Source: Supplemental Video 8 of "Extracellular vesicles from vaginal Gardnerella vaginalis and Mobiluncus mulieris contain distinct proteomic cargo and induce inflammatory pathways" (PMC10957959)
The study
The authors isolate extracellular vesicles (bEVs) from cultures of three vaginal bacteria, Lactobacillus crispatus, Gardnerella vaginalis and Mobiluncus mulieris, analyse their protein content, and add them to human cervical and vaginal epithelial cells and to immune cells to study how the host cells interact with them and respond.

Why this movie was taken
It belongs to a live-imaging set covering each vesicle type, plus a culture-medium control, on each epithelial cell type. Here M. mulieris bEVs were added to the ectocervical line Ect1/E6E7 (10^9 bEVs per dish; 2 x 10^5 cells plated). Green: cells stained with the dye Cytopainter. Red: bEVs stained with rhodamine B isothiocyanate before being added. Single panel, confocal microscope (Zeiss 880), glass-bottom dish in a temperature-controlled chamber. One image per minute, from 30 min to 1 h after adding the bEVs (31 frames; played at 6 frames per second). No clock or scale bar is visible in the frames seen.

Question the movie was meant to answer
Where is the red vesicle signal relative to the green cells, and does its position or amount change, or not, during this half hour?

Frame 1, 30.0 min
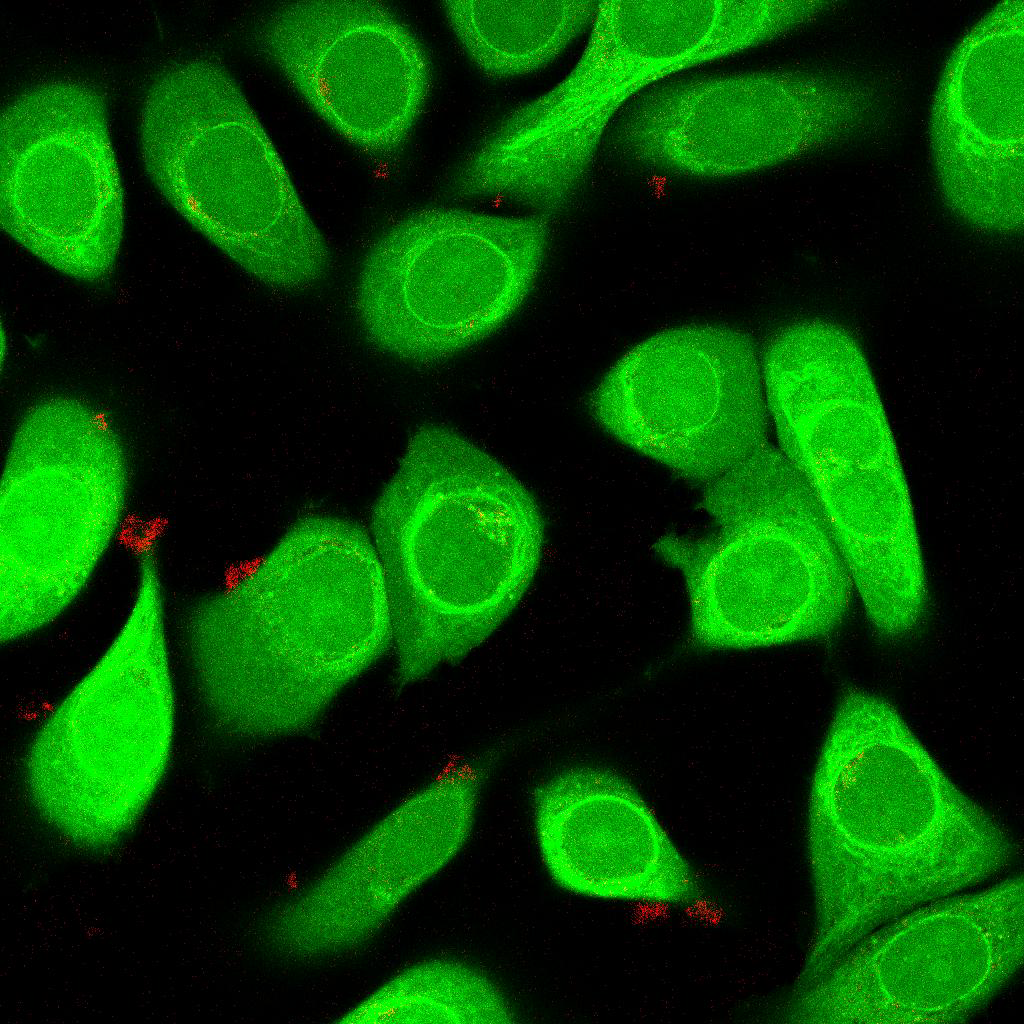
Ectocervical epithelial cells normally form a stratified squamous barrier against vaginal microbes. Here the immortalised Ect1/E6E7 line grows as a sparse single layer, leaving membrane flanks and tips exposed. Cytopainter fills the cytoplasm and picks out a rim around each nucleus, probably nuclear envelope and neighbouring ER. The cells look intact, mostly spread or elongated, and one appears binucleate.

M. mulieris sheds vesicles that can carry bacterial proteins and other ligands to host cells. In other systems, such vesicles bind the surface and then enter by endocytosis or fuse with the membrane, and they can also signal through surface receptors without entering; vesicle material can lie beside the nucleus within ten minutes (E. coli vesicles on HeLa cells, PMC5724897). The movie asks which stage these cells have reached 30 minutes after exposure, and whether it advances.

At this point the strongest rhodamine signal is outside the cells or at their margins: a large cluster at the tip of a tapering cell, another against its neighbour's flank, and others with no visible cell contact, probably on the glass. Single vesicles are too small to resolve, so these patches are probably aggregates. About seventy weaker specks lie within cell outlines, many grouped beside nuclei, the central cell's included. They exceed the dye bleed-through, and cells of this line given only the medium control show none, so vesicles already in endosomes are the likeliest reading. One optical plane still cannot exclude specks lying above or below the cytoplasm.

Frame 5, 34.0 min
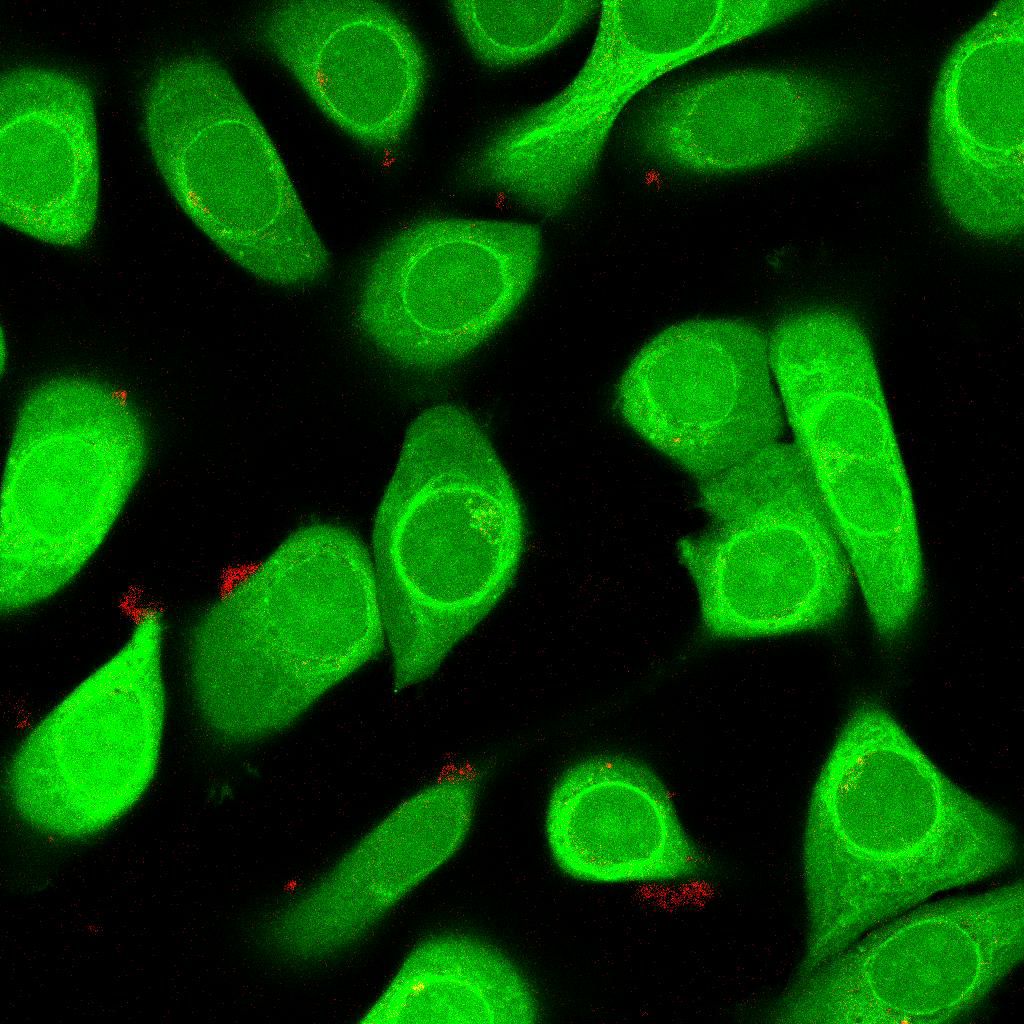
The cells are crawling and carrying attached vesicle aggregates with them. The tapering cell advances at its broad end and draws in its narrow tail over these four minutes, and the rhodamine cluster at the tail tip travels back with it. A smaller patch follows the neighbouring cell's advancing margin. Nearby debris on the glass barely moves, so this is not stage drift; the aggregates are probably bound to membrane or matrix adhering to it. Tail retraction in migrating cells generally depends on actomyosin contraction and adhesion release, and it would drag surface-bound cargo along.

Beneath the small rounded cell, two clusters converge into one patch and shift toward the cell as its lower edge withdraws, probably pulled by thin membrane too faint to see. Some clusters that looked detached earlier may therefore be tethered.

Specks beside nuclei persist without a clear increase, and the large clusters remain outside or at the margins. Binding and transport are supported; engulfment is not.

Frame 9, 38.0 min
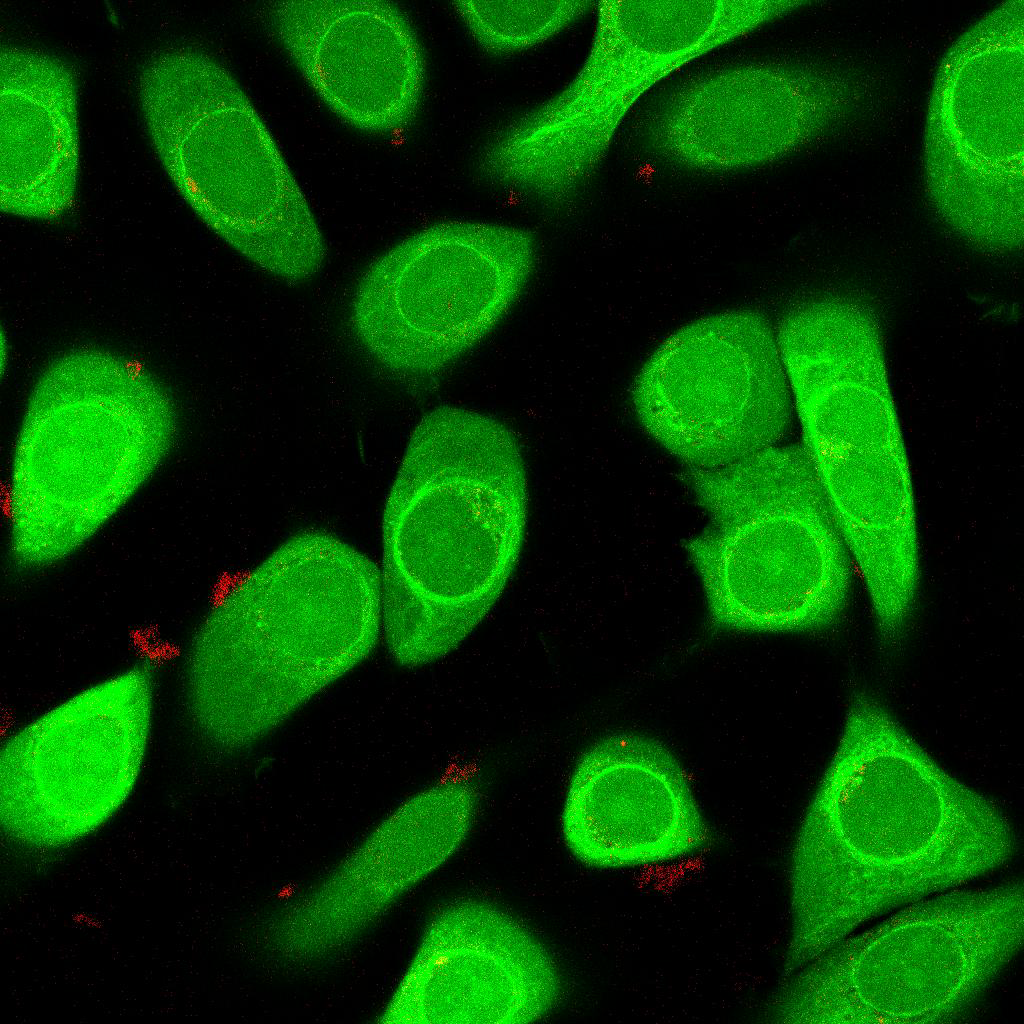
The cells keep crawling and the vesicle aggregates go with them, still without visible engulfment. The tapering cell shortens its tail steadily, and its rhodamine cluster follows while turning and lagging slightly. A faint strand bridges the gap, probably a retraction fibre or thin membrane, which supports a tether. The cell beyond it moves the opposite way with its front patch, and a cluster comes into view along its rear side. The small rounded cell also shifts, and the cluster beneath it follows. The debris I used earlier as a fixed reference now moves and changes shape, so these opposing cell movements are better evidence against stage drift.

Specks beside some nuclei travel with their cells, so they are probably cell-associated rather than loose. That fits endosomal vesicles better than autofluorescence, which cells given only medium do not show, though surface-bound vesicles remain possible. A central cell retracts its pointed tail with no vesicle cluster there, so this motility need not depend on local vesicle contact. Rhodamine inside the cells shows no clear rise.

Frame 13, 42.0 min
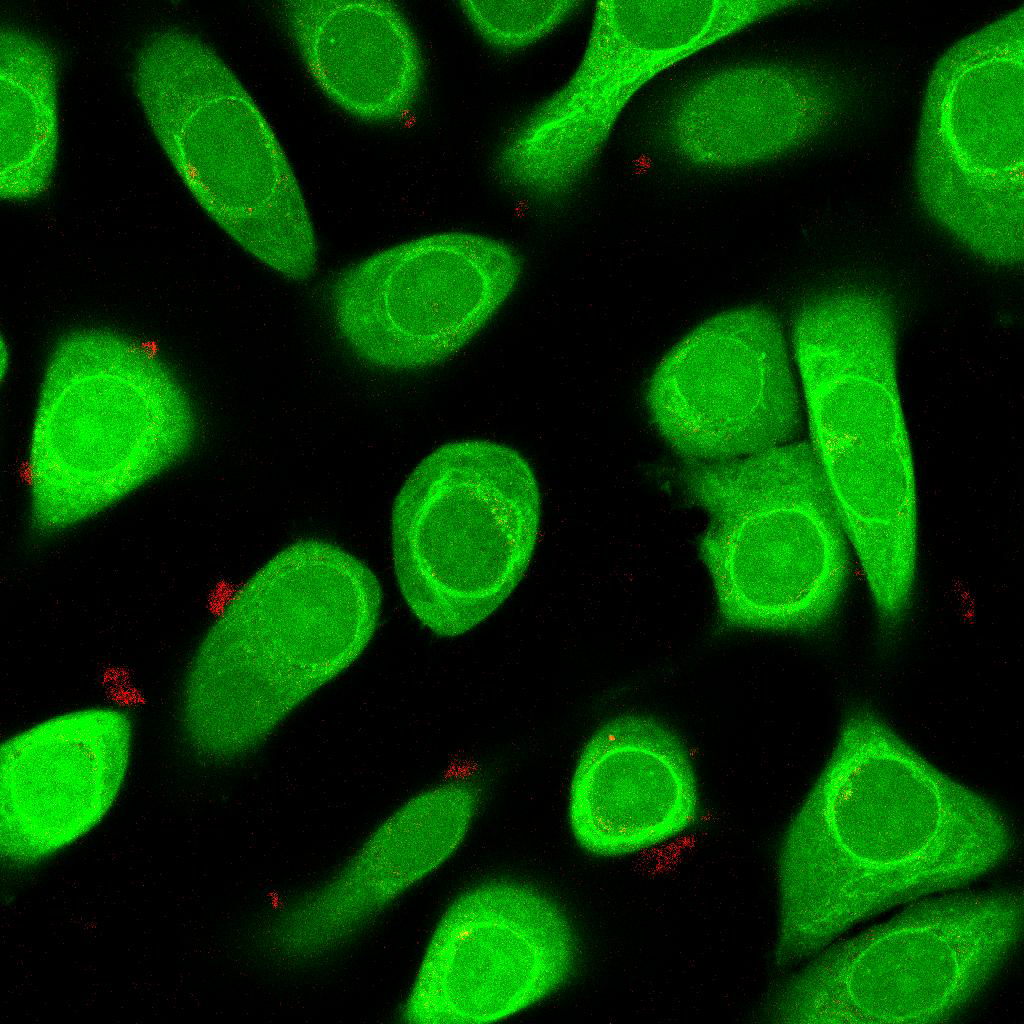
The cells keep dragging bound aggregates along their surfaces, and still none is visibly engulfed. The clearest case is the cell above the tapering one: its front and rear patches advance with it by similar distances, so both move as if attached to that cell. The front patch, which overlapped the margin, now sits right on it, the opposite of sinking inward. The tapering cell's cluster again follows its retreating tail, and the neighbour's flank cluster becomes more compact without entering the cytoplasm.

That neighbour loses contact with the central cell, which shortens and rounds as its tail draws in, probably by actomyosin contraction. Debris and thin protrusions fade together, so a slight rise in focus may exaggerate the rounding.

Another aggregate enters near the binucleate cell and travels faster than any cell here, touching none visibly. It is probably drifting in the medium, although an unseen membrane tether is possible. Specks beside nuclei persist without a clear rise.

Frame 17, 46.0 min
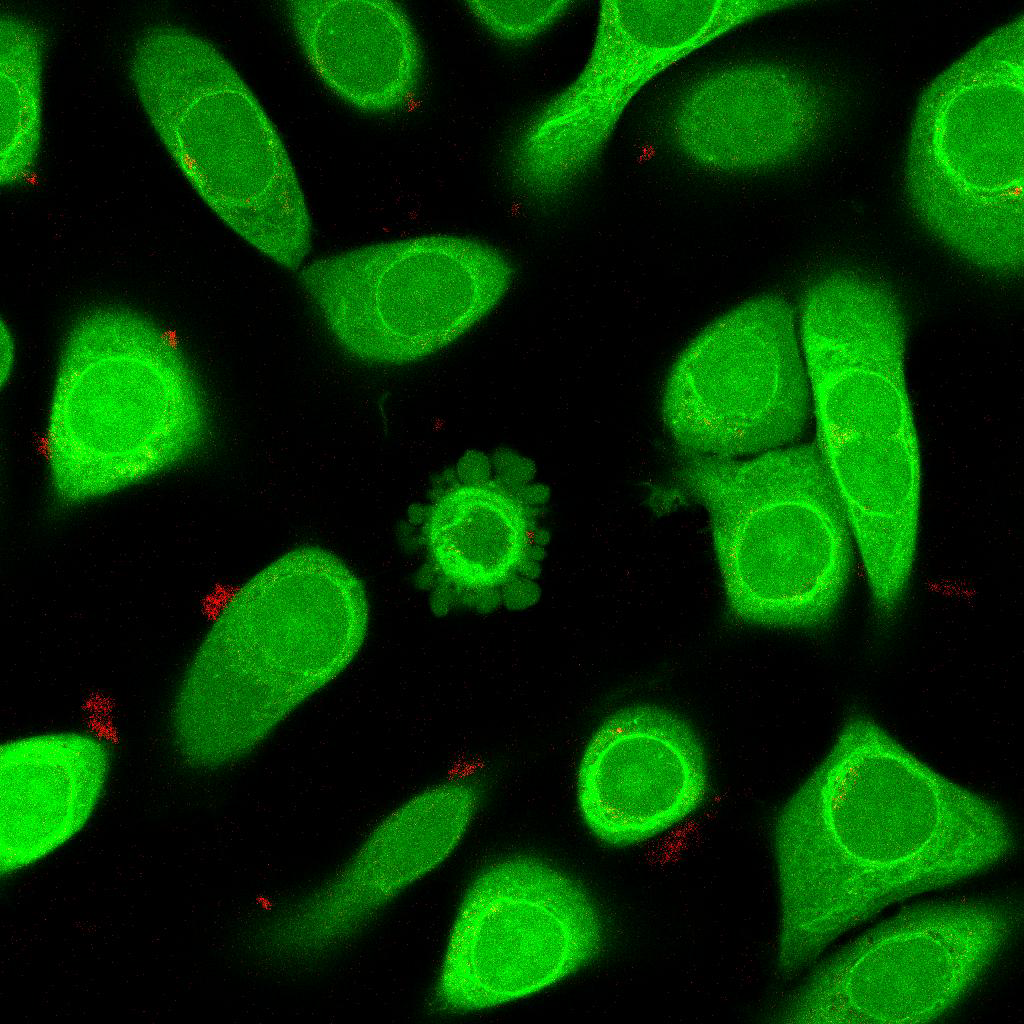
The central cell has begun blebbing violently, as cells do in the execution phase of apoptosis, although the blebbing alone does not commit it to death. It is still smooth at 43 minutes, buds small blebs by 44, and by 46 wears a wreath of swollen, Cytopainter-filled blebs around a shrunken body. In apoptotic cells, caspase-cleaved ROCK1 drives the contraction behind blebbing (PMC8087448), and pressure pushes membrane off the cortex; in a neuronal line, blebbing and nuclear condensation were still reversible after stress (PMC10329692). Its nuclear outline narrows by about a third and the perinuclear rim crumples but persists, which does not look like ordinary mitotic rounding. Retained dye suggests the membrane has not broadly ruptured, but no death marker is present.

The earlier tail retraction may have been the start of this detachment. No large vesicle cluster touches this cell, only a small patch on one flank; the specks beside its nucleus mostly leave the plane as it rounds, between 43 and 44 minutes. Vesicle toxicity, light damage and spontaneous stress all remain possible.

Two upper cells meet corner to tail at about 44 minutes and stay joined. Elsewhere, aggregates still ride on cell margins without visible engulfment. The aggregate near the binucleate cell now lingers and changes shape, making tethering or adhesion more plausible than free drift.

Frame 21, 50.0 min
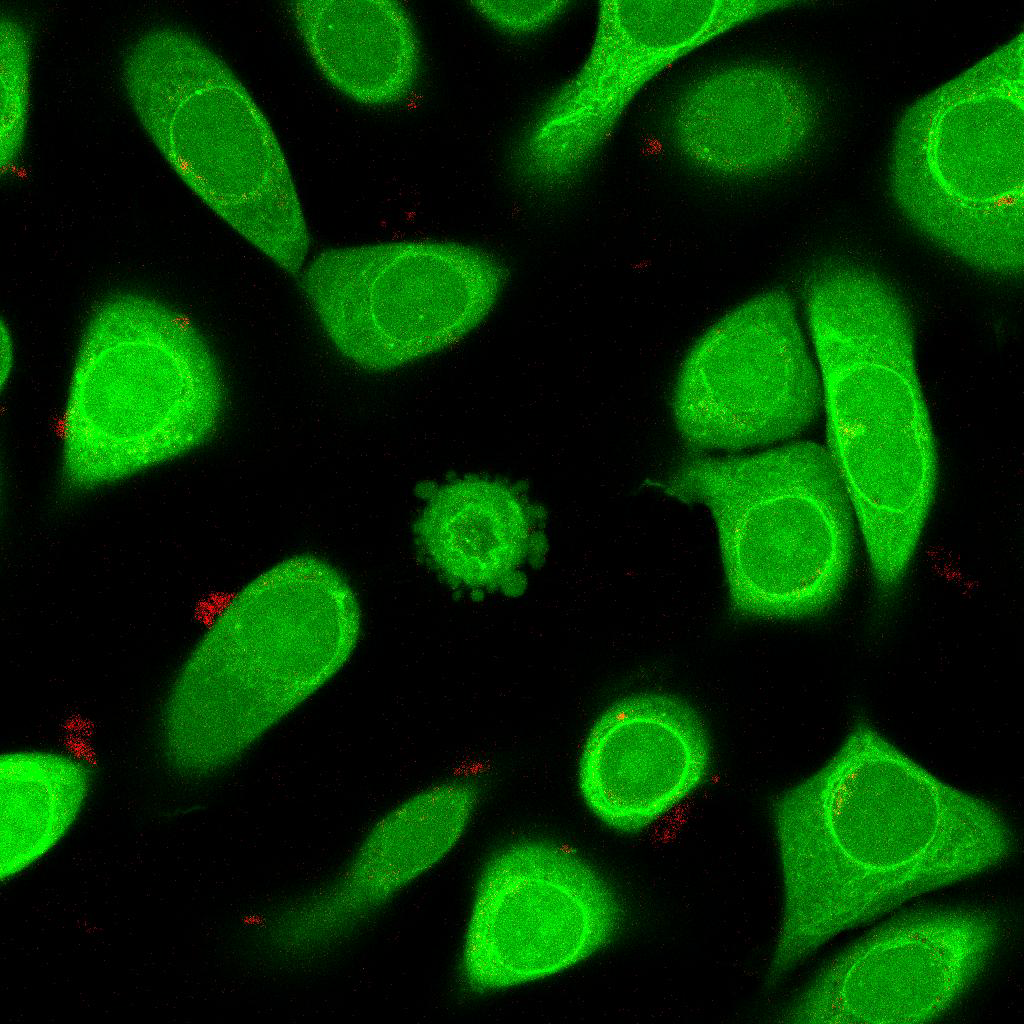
The central cell's blebbing eases from large swollen blebs to mainly small ones around a shrunken body. Its biggest blebs stand out at 47 minutes, a few large ones remain on one side to 49, and by 50 most are small. Its nuclear outline has narrowed to about half its width at 42 minutes; the rim stays crumpled but continuous enough to trace and still brighter than the interior, so envelope breakdown is not shown. Strong cortical contraction would draw both membrane and nucleus in, whether the cell is dying or only severely stressed; lifting off the glass could also shrink its section. It still holds dye. A small rhodamine patch touches its flank at 48 minutes and has gone from the plane by 50; no neighbour blebs.

The other cells mostly keep their aggregates outside. The tapering cell's cluster follows its tail, and the flank cluster stays external with unchanged signal. The exception is the front patch on the cell above: it passes from the margin to just inside it and loses about half its signal, which could be early engulfment or the margin sliding over or under it. The aggregate by the binucleate cell lingers, again favouring tethering. Perinuclear specks show no overall rise.

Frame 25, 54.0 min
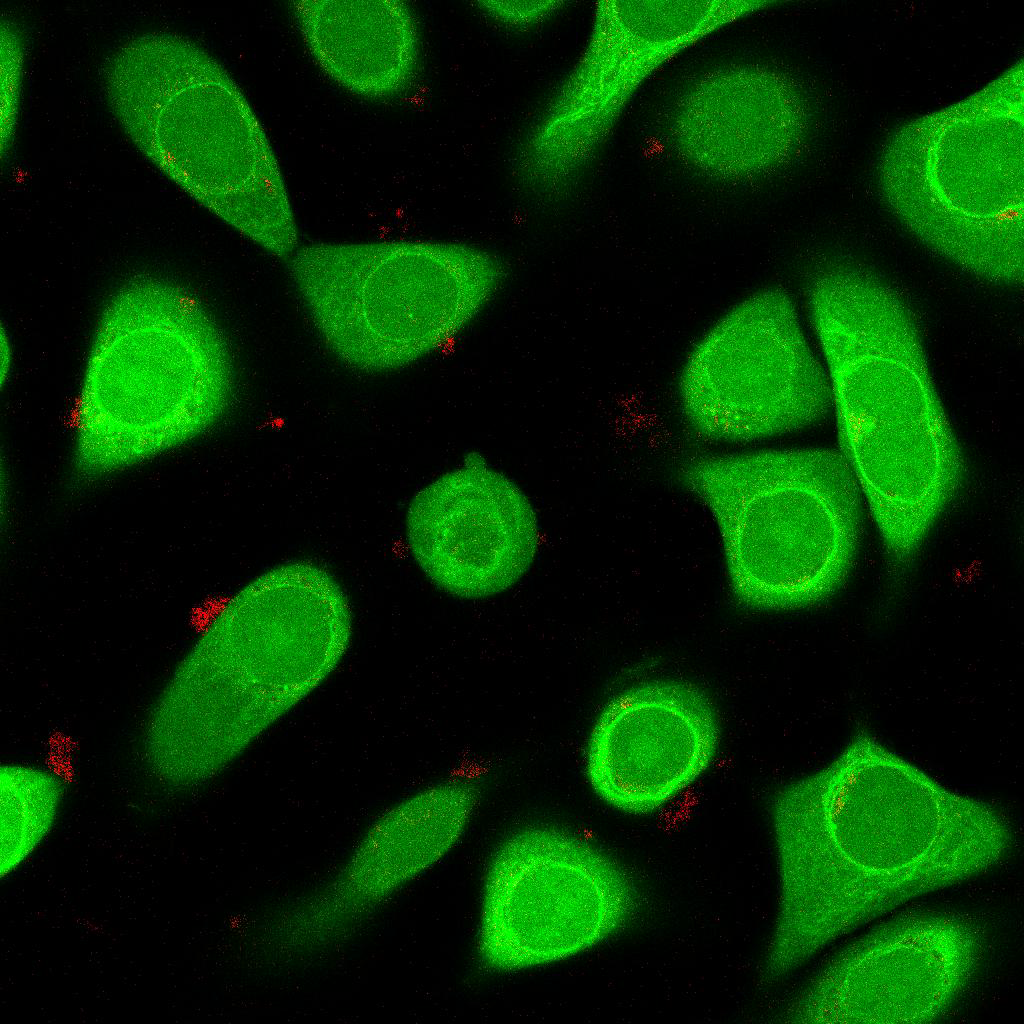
The blebbing central cell reseals into a nearly smooth sphere, so the earlier collapse is not running straight to fragmentation. Its blebs shrink to a fringe by 51 minutes, are few at 52, and are down to about one prominent bud by 54. The cortex has probably regrown beneath the detached membrane and pulled it in. Body and crumpled nuclear outline both widen again, the outline to about two thirds of its width before blebbing, without visible dye loss, which argues against leaky secondary necrosis. Recovery, paused apoptosis and an abnormal mitotic rounding all remain possible; no chromosomes are labelled to decide. Small rhodamine patches now persist on opposite flanks of the sphere, from 52 to 53 minutes.

Two cells of the three-cell group pull apart: the lower one has withdrawn its ruffle and a clear cleft opens between them.

Vesicle contacts still change by capture and transport. A cluster builds on the lower edge of one upper cell from 52 minutes, while free aggregates pass briefly into view. Established clusters follow their cells, including the small rounded cell's, yet stay external. The front patch is again the exception, lying further inside its cell's advancing margin than at 50 minutes and still weak; the margin may simply have grown past it. Perinuclear specks persist.

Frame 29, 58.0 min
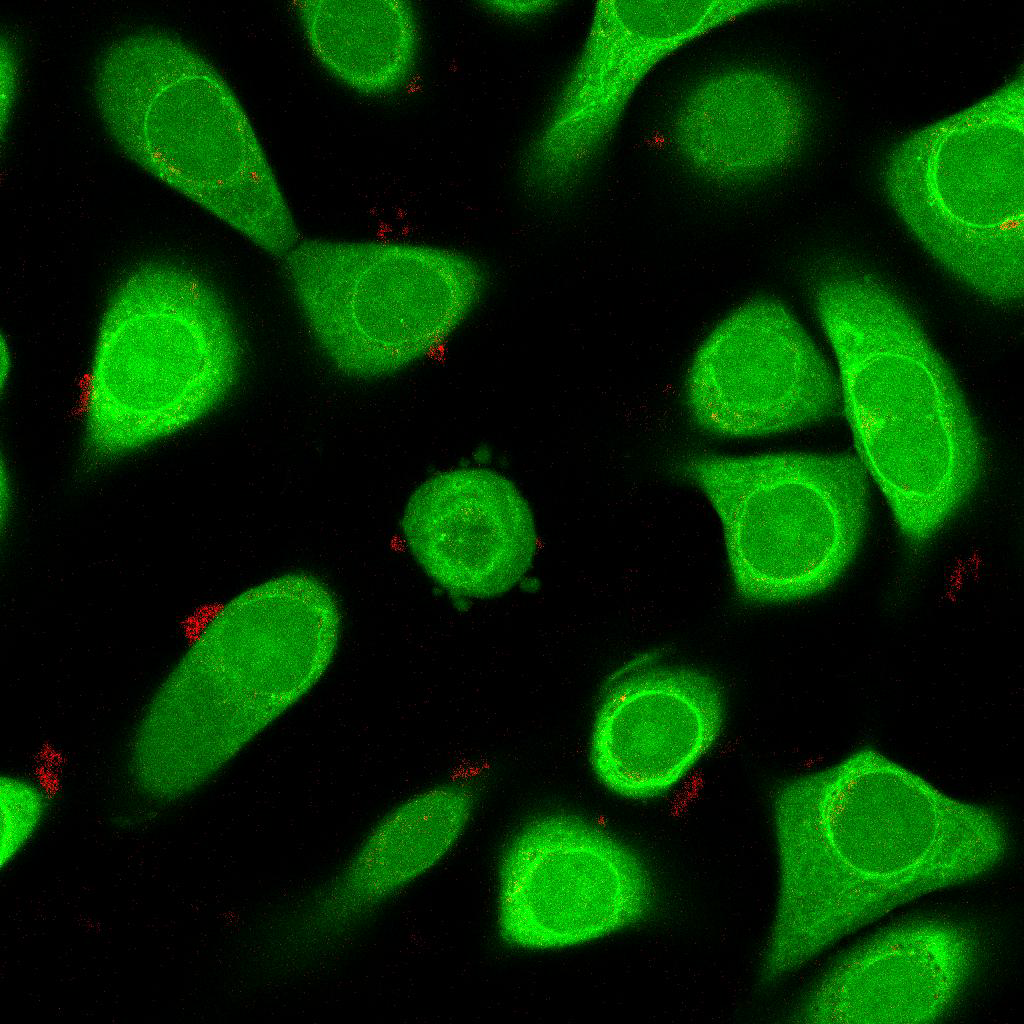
The rounded central cell keeps its size and shifts its blebs around rather than collapsing. The single bud gives way to others at new sites from 55 to 57 minutes, then several small blebs ring it by 58, probably where the actin cortex detaches from the membrane. Its stable diameter, retained dye and concentric membranes show a cell that holds together, but a crumpled outline still encloses its granular centre, and nothing here separates mitotic rounding from stalled apoptosis or recovery. Small vesicle patches stay on its opposite flanks.

Below it, the small rounded cell shifts toward a thin membrane fold that becomes clearer, probably a ruffle or lamella; the external vesicle cluster follows at its trailing side. Its perinuclear speck stays with it, consistent with an endosome but not proof.

Vesicle contact remains dynamic: a patch crosses the gap to the adjacent angular cell's shoulder, while the diffuse aggregate beside the three-cell group disperses or leaves the plane. The rear cluster on the upper cell that carries the front patch lengthens along the margin and its signal rises by about a third, by further capture or by more of it entering the plane. The front patch lies deeper inside that cell's margin while fading to less than half its signal at 54 minutes, so engulfment, or the lamella spreading past it out of focus, is now a real possibility there. The flank cluster remains marginal and undiminished; binding still outweighs demonstrable uptake.

